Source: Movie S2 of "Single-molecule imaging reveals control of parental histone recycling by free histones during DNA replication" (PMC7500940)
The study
The authors assemble nucleosomes from recombinant Xenopus laevis histones, one of them fluorescently labelled, on biotinylated phage lambda DNA (48.5 kbp). They attach single molecules to the glass of a microfluidic channel and film them by TIRF microscopy, later adding Xenopus egg extracts to follow histones during DNA replication.

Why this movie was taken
It is part of the basic description of the DNA templates, before any extract is used. There are no cells, only purified material in buffer. The template is lambda DNA carrying nucleosomes at high density, with biotin at both ends (described as doubly tethered). Yellow is Cy5 on histone H3 (H3-K36C-Cy5), so it shows labelled histones; the DNA itself is not shown in a separate colour. Single panel, about 59 x 29 pixels. Real time, 4.8 frames per second, 40 s in total: no buffer flow at first, then flow at 50 µl/min from 20 s. The flow direction is not stated. Scale bar 2 µm.

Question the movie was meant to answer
What does a DNA molecule densely loaded with nucleosomes look like without buffer flow, and does its shape or extension change when flow is applied?

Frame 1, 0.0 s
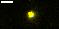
The system is a single piece of chromatin rebuilt from purified parts: a 48.5 kbp lambda DNA carrying many nucleosomes, each an octamer of Xenopus histones with about 147 bp of DNA wrapped around it. Biotin at both DNA ends is meant to anchor the molecule to the glass at two points. Cy5 on H3 reports where labelled octamers sit; bare DNA is invisible, so the DNA path has to be inferred from the histones.

Naked lambda DNA has a contour length of about 16 µm. Each nucleosome stores roughly 50 nm of that length in its wraps, so dense loading shortens the molecule strongly, and contacts between nucleosomes can fold it further. Thermal motion also coils any slack polymer: in other work, free lambda DNA imaged in salt shrank from about 2.5 µm bare to about 1.0 µm when fully loaded with octamers (PMC9481575). Flow drags on the chain, but one held at both ends can be pulled out only as far as its slack and tethers allow.

Before flow, all the detectable H3 lies in one compact cluster about 1.1 µm across, with no line of separate nucleosomes. The two anchors are therefore probably close together, although one end could be unattached. Much of this width is optical blur and a saturated display; allowing for the clipped centre leaves roughly 0.75 µm, still an upper limit for the chromatin. Flow from 20 s will test whether the cluster is a loose coil or a compaction that resists drag.

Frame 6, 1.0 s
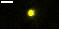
The chromatin stays compact without flow but is not stuck rigidly to the glass: it jiggles on its tether, as expected for thermal motion. The H3-Cy5 cluster shifts by about 0.2-0.3 µm between some frames, first to one side and back again, and ends slightly displaced in another direction. These moves have no consistent direction. A free particle of this size would probably wander farther in a second, so the small range supports attachment to the surface, though it cannot show whether one or both ends are held.

The cluster also changes from broad to elongated to nearly round within fractions of a second. Slack chromatin between the anchors is probably rearranging that fast, but at about 0.16 µm per pixel, noise and compression may account for much of the change in outline. No H3-bearing segment extends out of the cluster, so the nucleosomes move together and the molecule shows no net unfolding.

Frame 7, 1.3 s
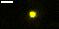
The chromatin is still a compact, mobile body, with no sign of unfolding before flow begins. The whole H3-Cy5 cluster has shifted diagonally by about 0.3-0.4 µm in a few tenths of a second, slightly more than its earlier moves, while staying close to 1 µm across. Its nucleosomes therefore travel together, as expected if thermal forces push a folded chain that is joined to the glass by some flexible slack. That slack could be bare or sparsely loaded DNA near the biotinylated ends, but without a DNA label this is a guess.

One step of this size does not show directed motion, and it does not tell us whether one or both ends are held. The slightly rounder outline is within the frame-to-frame variation already seen, and no H3-bearing strand extends from the cluster, so I see no evidence of a change in compaction.

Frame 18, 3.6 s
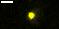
The chromatin remains folded and confined near its anchor, with no net change in compaction over these 2.3 s without flow. The H3-Cy5 cluster wanders back and forth within about 0.3 µm and ends only about 0.25 µm from where it began. Its excursions have not grown with the longer interval, as they should for a freely diffusing particle, so this strengthens the case for a tether. It also makes the larger step at 1.3 s look like ordinary thermal motion rather than the start of a drift.

The cluster's outline briefly tapers on one side at 2.5 s, becomes blunt again, and is tapered once more now. A short nucleosome-bearing loop could be fluctuating outward and falling back, but the taper is only one or two pixels long, so noise and compression could also produce it. No separate strand of H3 emerges and the body stays close to 1 µm across, so thermal motion alone is not opening the fold.

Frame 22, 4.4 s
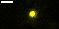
The chromatin keeps fluctuating as one folded body on its tether, with no lasting unfolding before flow. The H3-Cy5 cluster moves about 0.2 µm in the first fifth of a second, barely shifts over the next two frames, then moves another 0.15 µm or so. It ends roughly 0.3 µm from its starting place. Such uneven steps, within the size range seen earlier, suit thermal motion and need no steady pull.

The tapered side seen at 3.6 s becomes a small corner pointing away from the direction of movement at 3.8 s, then is gone by 4.0 s, leaving a blunt, finally rounder cluster. A few nucleosomes on a short loop may have lagged behind the body and been drawn back in by chain elasticity. However, movement during the exposure could smear the signal by a similar amount, and compression also distorts this edge. The slightly smaller final outline is therefore weak evidence for tighter folding.

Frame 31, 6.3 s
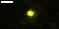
The chromatin stays folded and tethered, still driven by thermal motion alone, with no progressive opening. From 4.4 to 5.9 s the H3-Cy5 cluster shifts back and forth within about 0.25 µm. It then moves roughly 0.35-0.4 µm diagonally by 6.3 s, similar to the step at 1.3 s, so large excursions recur without building into a drift.

The cluster is slightly long in one direction at 4.6 s, roundish at 5.0 s, long in nearly the perpendicular direction at 5.4 s, and compact again by 6.3 s. Without a lasting long axis, the nucleosomes do not appear to be strung between two well-separated anchors. Closely spaced anchors, or only one attached end, would both fit. Naked lambda coils relax in roughly a tenth of a second, so successive frames could catch largely independent shapes of the slack chain, although pixel noise and compression contribute to these outlines.

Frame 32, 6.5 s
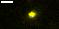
The folded chromatin makes another thermal excursion, still without flow and still without unfolding. Its H3-Cy5 cluster moves about 0.3 µm diagonally in a single 0.2 s frame, as far as it has usually strayed over several seconds. The tethered body can therefore cross much of its permitted range within about one frame. This suits a soft, slack attachment: thermal kicks displace the chain quickly, and the tether limits how far it goes rather than the surrounding fluid slowing it.

The nearly round cluster also becomes wider than tall, about 1.2 by 0.9 µm, with small corners. The slack nucleosomal chain may have spread briefly along one axis, but the long axis lies roughly along the movement, so smearing during the exposure could give the same shape, and compression sharpens the corners. No separate H3-bearing strand appears, so this is not evidence of lasting decompaction.

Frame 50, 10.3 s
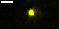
The chromatin stays folded and tethered through another 3.8 s without flow, while its slack keeps changing shape. The H3-Cy5 cluster is long in one direction at 6.5 s and long in nearly the perpendicular direction by 7.1 s, about 1.3 by 0.85 µm, its most elongated shape so far. It is compact again at 7.7 s. This recovery, with no external force, fits a flexible chain that thermal motion deforms and its own elasticity and internucleosomal contacts draw back together. The changing long axis again argues against widely separated anchors, though smear within an exposure could add to the elongation.

A short taper at 9.0 s is gone by 9.6 s, probably a nucleosomal loop falling back, or noise. The cluster ends rounder and about 0.3 µm from where it began, but it took no steady route there: it swung by up to about 0.27 µm per frame in changing directions on the way, so this is not drift.

The total H3-Cy5 signal has also faded by roughly 15% since the start, with no flow. Dye bleaching is the likeliest reason, and it also makes the visible outline shrink, so the smaller cluster does not show lasting compaction.

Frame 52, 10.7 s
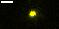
The folded chromatin keeps being reshaped by thermal motion alone, and its slack contracts and spreads again within two frames. The H3-Cy5 cluster moves about 0.2 µm by 10.5 s and looks smaller and blockier, roughly 0.9 µm each way. By 10.7 s it has moved only slightly further, in a different direction, yet is broader, about 1.1 by 0.9 µm, with a shallow notch between two lobes on one side.

The lobes could be two nucleosome-rich parts of the chain briefly swinging apart. However, the notch is only about a pixel wide, so compression could have carved it, and no gap separates the lobes. The smaller outline at 10.5 s need not mean tighter folding either: TIRF excitation fades within a few hundred nanometres of the glass, so nucleosomes that fluctuate upward would dim. Size and position stay within their earlier range, so this shows no lasting decompaction.

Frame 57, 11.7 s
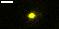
The chromatin stays folded and tethered without flow, and its slack keeps rearranging. The H3-Cy5 cluster hardly moves until 11.1 s, goes about 0.25 µm to one side at 11.3 s and returns by 11.5 s. It then moves about 0.3 µm in a nearly perpendicular direction. Reversal followed by a new heading fits thermal kicks on a restrained chain, rather than a steady pull.

The two lobes at 10.7 s do not persist: the notch appears on another side at 10.9 s and is gone by 11.1 s, so they were either a very brief fluctuation or compression, not stable nucleosome-rich domains. The cluster tapers at 11.3 s, is nearly round at 11.5 s and widens to about 1.2 by 0.9 µm by 11.7 s. This last elongation lies mostly across the movement, so smear explains it poorly; the slack chain may have spread sideways, although compression artefacts also change in this frame. No H3-bearing strand separates, so lasting decompaction is not evident.

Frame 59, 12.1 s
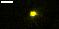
The folded chromatin makes another large thermal excursion on its tether, still without flow and without opening. Its H3-Cy5 cluster moves about 0.2 µm by 11.9 s and nearly as far again by 12.1 s on roughly the same heading, ending almost 0.4 µm away. That matches the largest earlier excursions. Two similar steps in a row can easily arise by chance, or because the slack chain had not fully relaxed between frames, so they do not imply a steady pull.

The sideways spread at 11.7 s is gone by 11.9 s, when the cluster is nearly round, so the chain probably drew back together within one frame. By 12.1 s it is wider than tall again, about 1.0 by 0.8 µm, with a short taper on one side. A small nucleosomal loop could make that taper, but it is faint, and the straight trailing edge looks like compression. The flatter outline is therefore poor evidence for tighter folding.

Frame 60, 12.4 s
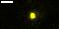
The tethered chromatin springs back from its last excursion within one frame, still without flow, which weakens any idea of a steady pull at 11.9-12.1 s. The H3-Cy5 cluster moves roughly 0.35 µm, mostly back toward the side it had come from, and so cancels much of its earlier displacement. A stretched tether or slack linker would give such a restoring force, although a random thermal kick could produce a single reversal just as well.

The folded chain also changes from wider than tall to taller than wide, about 1.1 by 0.9 µm, and its short taper is gone. The slack has probably rearranged again, but the new long axis lies along the movement, so smear during the exposure may contribute. The H3 signal stays in one body of similar size, so neither the fold nor the tether shows lasting change.

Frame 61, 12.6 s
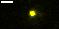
The folded chromatin makes another large thermal jump on its tether, again without flow or opening. The H3-Cy5 cluster moves nearly 0.4 µm in one frame, as far as any single step so far, along nearly the same axis as its last move. Since it stays within its usual range, this is probably a swing back rather than further travel. Slack in the tether lets the body cross that range in about 0.2 s, so one frame's position says little about the next. The recoil suggested at 12.4 s therefore need not have returned the chain to a preferred resting place.

The chain also changes from taller than wide to slightly wider than tall, about 1.0 by 0.9 µm. This width lies across the movement, so smear does not explain it, and the slack may have rearranged again. However, compression residue borders the flat trailing edge and may have trimmed it, so the shorter outline is not evidence of tighter folding.

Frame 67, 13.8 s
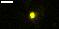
The folded chromatin goes through a quieter spell, still without flow and with no lasting opening. After the large jumps up to 12.6 s, its H3-Cy5 cluster moves only about 0.15 µm by 12.8 s, then stays within roughly 0.1 µm until 13.6 s. It then moves nearly 0.2 µm further from its 12.6 s position, for a net shift of about 0.3 µm. Small thermal steps in a row can arise by chance near the middle of the tether's range. The slack could also have briefly touched the glass, or an internucleosomal contact could have shortened it, but the renewed movement shows that any such restraint did not last.

Shallow notches appear on different sides and vanish between frames, so they give no evidence of stable nucleosome-rich domains. By 13.8 s the cluster is taller than wide, about 1.0 by 0.8 µm, along its last movement. Smear could explain this as well as brief stretching of the chain.

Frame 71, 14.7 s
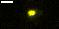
The chromatin stays folded and tethered without flow, with a quiet stretch followed by another sudden rearrangement of its slack. Its H3-Cy5 cluster moves nearly 0.2 µm by 14.0 s, then only about 0.1 µm or less per frame until 14.5 s. By 14.7 s it has jumped about 0.25 µm diagonally and spread to about 1.2 by 0.9 µm, roughly across its earlier long axis.

This matches the spreads at 6.5 and 11.7 s. The chain probably reaches this extent repeatedly by chance, and its elasticity and internucleosomal contacts then pull it back. Smear along the jump could account for part of the width. Nucleosomes settling closer to the glass, where TIRF excites them more strongly, could also enlarge the outline without any unfolding.

The small points on the cluster at 14.2-14.5 s do not persist, and compression could have produced them. They are therefore not evidence of nucleosomal loops, and no H3-bearing strand separates.

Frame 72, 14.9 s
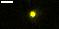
The folded chromatin draws its slack back in within one frame, still without flow, so the spread at 14.7 s was a passing fluctuation and not the start of unfolding. The H3-Cy5 cluster narrows from about 1.2 to 0.9 µm across its former long axis and becomes slightly longer the other way, about 1.0 µm. The narrowing is one-sided: one edge stays nearly in place while the opposite edge comes in by about 0.35 µm. Part of the 0.25 µm shift in the cluster's centre therefore probably reflects nucleosomes on that side rejoining the main body, in addition to movement of the whole fold. Chain elasticity and thermal motion could both do this, but nucleosomes rising away from the glass, or less smear in this exposure, would also shrink the outline.

A faint extension on one side could be a sparsely labelled loop, but it is about as weak as the compression residue nearby, so I would not count it as an emerging strand.

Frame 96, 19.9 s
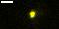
The chromatin reaches the end of the no-flow period still folded and tethered, so 20 s of thermal motion has neither opened it nor released it from the glass. Its sharpest excursion in this stretch comes at 15.4-15.6 s, when the H3-Cy5 cluster jumps almost 0.4 µm in one frame, as far as at 12.6 s, yet it finishes within 0.1 µm of its 14.9 s position. The tether therefore still sets how far it strays. Its average position has nevertheless shifted by about 0.15 µm along one axis since the first 5 s, a slow wander that could be a slight change in how the molecule is held, or stage drift.

The slack chain still fluctuates: the cluster is broad and lopsided at 15.7 s, about 1.2 µm along its longer axis, nearly round by 16.5 s, and slightly elongated in another direction by 19.9 s. Meanwhile the total H3 signal has faded smoothly by about 30% since the start. Dye bleaching probably explains this, and the outline shrinks with it, so the smaller spot is not tighter folding.

This is the baseline for the flow test. Drag should shift the cluster persistently downstream, and draw out a strand of H3 only if it overcomes chain elasticity and internucleosomal contacts.

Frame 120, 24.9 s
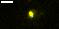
The folded chromatin stays compact through the first 5 s after flow should have started, so drag has not visibly pulled it open. No strand of H3-Cy5 extends from the cluster, and single-frame moves of up to about 0.36 µm (23.5 s) match those before flow. The cluster ends about 0.25 µm from its 19.9 s position, after swings in both directions, so there is no steady downstream push.

The slack still fluctuates: the long axis is diagonal at 22.4 s, steeper at 23.2 s (about 1.2 by 0.8 µm), and the cluster is nearly round by 24.1 s. At 24.9 s it is slimmer, about 1.1 by 0.7 µm, which may be early alignment with flow or another thermal shape. H3 keeps fading at its pre-flow pace, so part of this slimming is loss of signal, and flow is not stripping labelled histones any faster.

In this study's companion movie, a low-density molecule held at one end is drawn out to roughly 8-9 µm within about 1.5 s of the same nominal flow rate starting, with H3 strung along it. The equivalent time has passed here, so a slow build-up of flow is an unlikely explanation. Nucleosomal wrapping, internucleosomal contacts and the second tether probably resist drag, but loading and tethering both differ between the two movies, so they cannot be separated.

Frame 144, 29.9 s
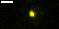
The folded chromatin still resists opening at nearly 10 s of nominal flow, and its behaviour looks like that before flow. Its H3-Cy5 cluster swings back and forth within about 0.35 µm and ends roughly 0.15 µm from its 24.9 s position. Its average position has slipped by about 0.15 µm since the last seconds before flow, but along the axis of the earlier slow wander and back to where it sat at the start of the movie, so flow is not needed to explain it. The slim shape at 24.9 s is gone by 25.8 s, which weakens my suggestion of early alignment with flow. The cluster is widest roughly across that former axis at 27.4 s, then tapers on one side at 29.9 s, where compression also flattens the opposite edge.

Nothing here reports flow independently. A compact body close to the glass sits in slow-moving fluid and probably feels drag well below a piconewton. In other single-molecule work, unwrapping the outer DNA turn takes about 3-6 pN (PMC9388122), and unfolding lambda chromatin fibres takes about 2-5 pN (PMC9481575). Wrapped DNA should therefore survive, while internucleosomal contacts or closely spaced anchors probably keep the slack from being drawn out.

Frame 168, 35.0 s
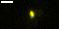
The folded chromatin keeps fluctuating around the same anchored position after 15 s of nominal flow, so drag has neither carried it downstream nor opened it. The H3-Cy5 cluster moves about 0.2 µm to one side by 33.3 s and back by 34.1 s, and ends within about 0.1 µm of its 29.9 s position. A slack molecule held at one end should settle downstream of its anchor, as the low-density molecule in the companion movie does, so this return favours a short tether or two anchors, unless the compact body near the glass feels too little drag to matter.

The slack still changes shape: the cluster is broad at 31.6 s, nearly round at 32.5 s, and slim again at 35.0 s, about 1.2 by 0.75 µm, roughly across its 34.1 s long axis. This resembles the 24.9 s shape, and even the brief elongation at 7.1 s before flow, but it comes and goes, whereas alignment by steady flow should persist. The bite in the edge at 33.3 s is probably compression, not a nucleosome-free gap. H3 keeps fading at the pre-flow pace, so the spot is narrower than early in the movie without any need for tighter folding. No H3-bearing strand emerges.

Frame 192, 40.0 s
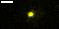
The chromatin ends the movie as it began, folded and held near one spot, so about 20 s of nominal flow has produced no lasting stretch or downstream shift. Its H3-Cy5 cluster moves about 0.15 µm to one side by 36.6 s, roughly 0.3 µm back past its starting place by 37.5 s, then returns. It finishes about 0.2 µm from its 35.0 s position, within its pre-flow range.

The slim shape at 35.0 s is gone by 35.8 s, and by 40.0 s the cluster is wider across that former axis, about 1.0 by 0.8 µm, so the slimness was not steady alignment with flow. The corner at 37.5 s and the notch at 39.2 s are brief and probably compression.

What has changed is the amount of detectable H3: the signal is down to about half its starting level, and the visible spot has shrunk from about 1.1 to 0.8 µm with it. The fading ran at nearly the same rate with and without flow, so dye bleaching is the simplest cause; a slow loss of nucleosomes cannot be excluded, but flow did not speed it up and no detached H3 is visible.

Closely spaced anchors, contacts between nucleosomes, and weak drag near the glass could each explain the resistance to stretching. One molecule without a DNA label cannot separate them.

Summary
Nucleosomes wrap lambda DNA around histone octamers and shorten it; contacts between nucleosomes can fold it further. Thermal motion coils and shakes any slack, while the surface attachment limits how far the molecule can wander. From 0 to 20 s, without flow, H3-Cy5 stayed in one cluster about 1 µm across, much of that optical blur. The cluster moved by up to about 0.4 µm in one frame (12.6 and 15.6 s) and reversed often; its typical displacement was the same after 0.2 s as after 2 s, as expected for a confined body. Its average position wandered slowly by about 0.15 µm along one axis and had come back by about 30 s. Its slack seemed to spread and draw back within a frame or two (7.1, 11.7 and 14.7-14.9 s), although blur and compression affect these outlines. From 20 to 40 s, with nominal flow, the chromatin stayed in one body and kept fluctuating within the same range. Slim shapes at 24.9 and 35.0 s did not last, so they were not steady alignment with flow. No H3-bearing strand emerged, and no labelled piece was seen to leave. The H3 signal faded by about half over 40 s, at nearly the same rate before and during flow, probably by dye bleaching, and the visible spot shrank with it.

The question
The movie answers partly. Without flow, this densely loaded molecule looks like a compact, mobile spot about 1 µm across (0.0, 6.3, 12.1, 14.9 s), with a true width probably below 0.75 µm. With flow, it shows no stretch, no lasting change of shape and no lasting downstream shift: at 40.0 s it is still compact and lies about 0.1 µm from its 0.0 s position. Its smaller apparent size by then follows the fading, which began before flow. Compactness without flow is not special, since slack DNA coils anyway; the failure to stretch is. In the companion movie, a low-density molecule held at one end is drawn out to about 8-9 µm within roughly 1.5 s of the same nominal flow rate. The cause is not resolved, because that molecule differs in both loading and tethering, the DNA and its anchors are invisible, nothing in this image reports flow, and only one molecule is shown.

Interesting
1. The chromatin is shorter than wrapping alone may explain. At roughly 200 bp per nucleosome, a few micrometres of DNA path would remain, so thermal coiling or internucleosomal contacts probably condense it. In other work, free lambda DNA shrank from about 2.5 to 1.0 µm at full loading (PMC9481575). Moderately sure. Vary salt or magnesium, remove histone tails, and count nucleosomes; compare low and high loading with the same tethering.

2. The cluster crosses much of its range in about 0.2 s, both before and during nominal flow. This suggests a soft, short linker, perhaps bare DNA near the biotinylated ends. Confinement is fairly certain; the linker is a guess. Stain the DNA, film faster, and cut one end with a restriction enzyme.

3. Brief spreading and recovery suggest that the fold is flexible, not a rigid aggregate. Low confidence: the outline changes by only a few pixels, and its shape in one frame does not predict the next, as fast relaxation or exposure blur would both give. Measure raw-data shape fluctuations against immobile beads and crosslinked chromatin; stronger flow or optical tweezers would then show whether the fold opens reversibly and keeps its H3.

